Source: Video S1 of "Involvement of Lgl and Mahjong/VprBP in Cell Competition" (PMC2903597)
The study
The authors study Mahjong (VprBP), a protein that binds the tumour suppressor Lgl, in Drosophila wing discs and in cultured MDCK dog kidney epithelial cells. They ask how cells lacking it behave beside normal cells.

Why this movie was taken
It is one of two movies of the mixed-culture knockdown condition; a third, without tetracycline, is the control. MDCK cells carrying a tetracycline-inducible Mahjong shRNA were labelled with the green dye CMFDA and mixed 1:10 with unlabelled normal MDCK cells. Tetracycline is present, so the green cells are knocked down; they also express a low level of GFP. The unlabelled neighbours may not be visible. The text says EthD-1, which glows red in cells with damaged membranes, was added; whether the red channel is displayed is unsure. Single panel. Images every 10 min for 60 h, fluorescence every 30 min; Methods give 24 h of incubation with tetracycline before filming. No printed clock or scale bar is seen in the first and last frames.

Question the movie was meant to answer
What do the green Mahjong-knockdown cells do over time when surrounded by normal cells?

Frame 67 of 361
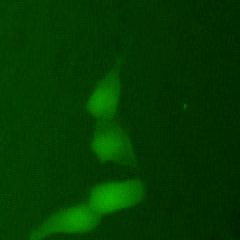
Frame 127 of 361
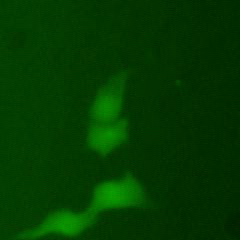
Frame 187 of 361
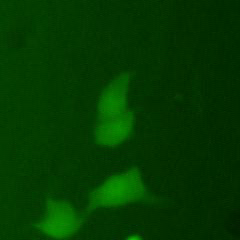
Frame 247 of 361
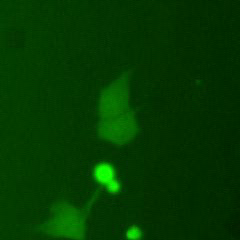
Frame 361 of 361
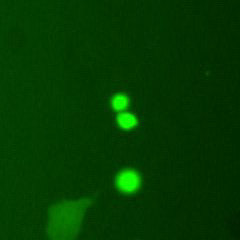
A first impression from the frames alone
Two modes of leaving the sheet: slow rounding to a large smooth sphere versus fast crumpling to small compact bodies. Seen: the third cell fills with refractile granules at frames 196-206, rounds by frames 217-227 and stays a large smooth sphere. The upper pair shows no such granule-filled stage in the sampled frames up to 309, goes through a fibrous crumpled stage and ends as visibly smaller bodies. Inference: these may be different processes, such as live extrusion or loss of adhesion for the third cell and apoptotic contraction for the pair, in cells with the same knockdown. The phenotype would then not be a single death programme. Starting cell volume and neighbour density also differ, so one programme under different constraints remains possible.

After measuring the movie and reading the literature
One dying cell rounds slowly, others collapse suddenly
Of five Mahjong-depleted kidney cells seen collapsing inside two movies, one rounded up slowly (12-31 frames) and four crumpled abruptly (0-4 frames in nearly every measurement); a death stain in the paper marks the slow cell and its two fast neighbours alike as dead, and the slow cell's larger remains mostly reflect that it was larger beforehand.

What would settle whether these are two death programmes, caspase and membrane reporters in the same cells, cannot be run from the files. The cause is therefore untested; what follows is tempo, size and the paper's own death stain.

When Mahjong-depleted cells are lost from a normal MDCK sheet, do they all go the same way? Of five labelled losses with onset in view, one was slow and four abrupt. The slow one, the third cell, brightens over 31 frames (197-228); the pair beside it needs 2 and 4 frames from frame 312. The third stays slower than the pair at five thresholds, 12-29 against 0-4 frames. The rest of the image changes normally, so no gap explains it. One measurement disagrees: at the lowest threshold a cell in the second movie scores 16 frames, though by eye it is unchanged until it crumples.

Parts of the original description fail. The pair does pass through a granular, crumpled stage, only briefly; the third does not stay a smooth sphere but splits into two bodies and rejoins. About 80% of its sideways shrinkage falls in a single 12-frame green interval, so the contrast lies mainly in rounding and brightening.

Size is mostly inherited. Before collapse the third had 1.5-1.6 times the area and about 1.9 times the green signal of each pair cell; its remains are about 1.65 times larger.

In the second knockdown movie both losses are abrupt, one with long-lasting blebs. In the no-tetracycline control no tracked labelled cell was lost; two round bodies proved to be a division.

Figure 3A shows this very field. The third cell is EthD-1 positive at 44 h, and all three cells are positive at 52 h, which speaks against live extrusion, although permeabilisation could follow detachment between panels. The authors found that all and only dead cells were extruded and that a caspase inhibitor prevents most death. The panels also suggest 5 rather than 10 minutes per frame, so hours are uncertain while ratios hold.

The likeliest account is one mostly caspase-dependent death with variable execution. That size or the neck to a fourth cell slowed the third is inference.

The nearest paper, with the same design but Rpl24 knockdown, reports most losers fragmenting before extrusion and a minority leaving unfragmented. What remains new is a single slow-rounding example.

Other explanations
(1) Live extrusion/loss of adhesion of the third: against, EthD-1 positive at 44 and 52 h and the authors' 'only dead cells' statement. For, no red panel exists between 36 and 44 h, so detachment may precede permeabilisation. About 5%.
(2) Two death programmes (gradual/lytic versus rapid contraction): for, the tempo gap and large round body; caspase-3/DFNA5 secondary necrosis is a known branch (PMC5216131). Against, no green swelling (770-826 px at 229-265, then 677-801), no reporter, 1 slow cell. Phase-filled area does rise from 358-373 (234-236) to 650-680 (250-254), which would favour swelling, but reads about 549 at 230, so it is unreliable. About 15%.
(3) Imaging artefact (gap, focus, splice, threshold): not supported as cause. About 2%.
(4) Third is binucleate or two cells: two EthD-1 positive bodies and higher green allow it; no clear second nucleus or boundary before collapse. Undecided; compatible with the best account.
(5) Mitotic rounding: against, no respreading through frame 361 and EthD-1 positive; the control division at 314-325 shows what mitosis looks like here.

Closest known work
Nearest: PMC13382627 (opened), same design (tetracycline shRNA losers 1:10 in normal MDCK). Most SYTOX-positive Rpl24-knockdown cells fragmented just before apical extrusion and took up SYTOX at the same time; a much smaller fraction was extruded unfragmented, read as entering extrusion at different stages of death. Same: two morphologies among dying losers, one rare. Different: gene, and fragmentation rather than rounding time as criterion. Left as new: one slow-rounding example under Mahjong knockdown. PMC7810754 (opened): two neighbour mechanisms in MDCK apoptotic extrusion, typical duration 60 min; not loser-cell death classes. PMC5216131 (opened): DFNA5 decides ballooning versus small apoptotic bodies; macrophages and 293T, no competition. PMC8137148 (abstract opening in search only): model of epithelial competition.

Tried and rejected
Hidden gap or splice at 311-312. Threshold dependence: third slower than both pair cells at all five thresholds; S2-A gives one contrary value, 16 frames at threshold 110 against 12 for the third, attributed to early low-level brightness. Swelling of the third: suggested by phase area, not by green; not claimed. Automated survey of refractile bodies: finds the third slow (24-26) and pair fast (4-5), but also returned 41 frames for an S2 track joining already-dead bodies, and a control 'slow' hit (25) that is abrupt by eye, and one main hit that is floating debris; not used for statistics. A sixth scorable loss at the bottom edge: body arrives already round. EthD-1 brightness compared by eye only, scaling unknown. Literature searches for fast versus slow MDCK extrusion found nothing closer than PMC13382627.

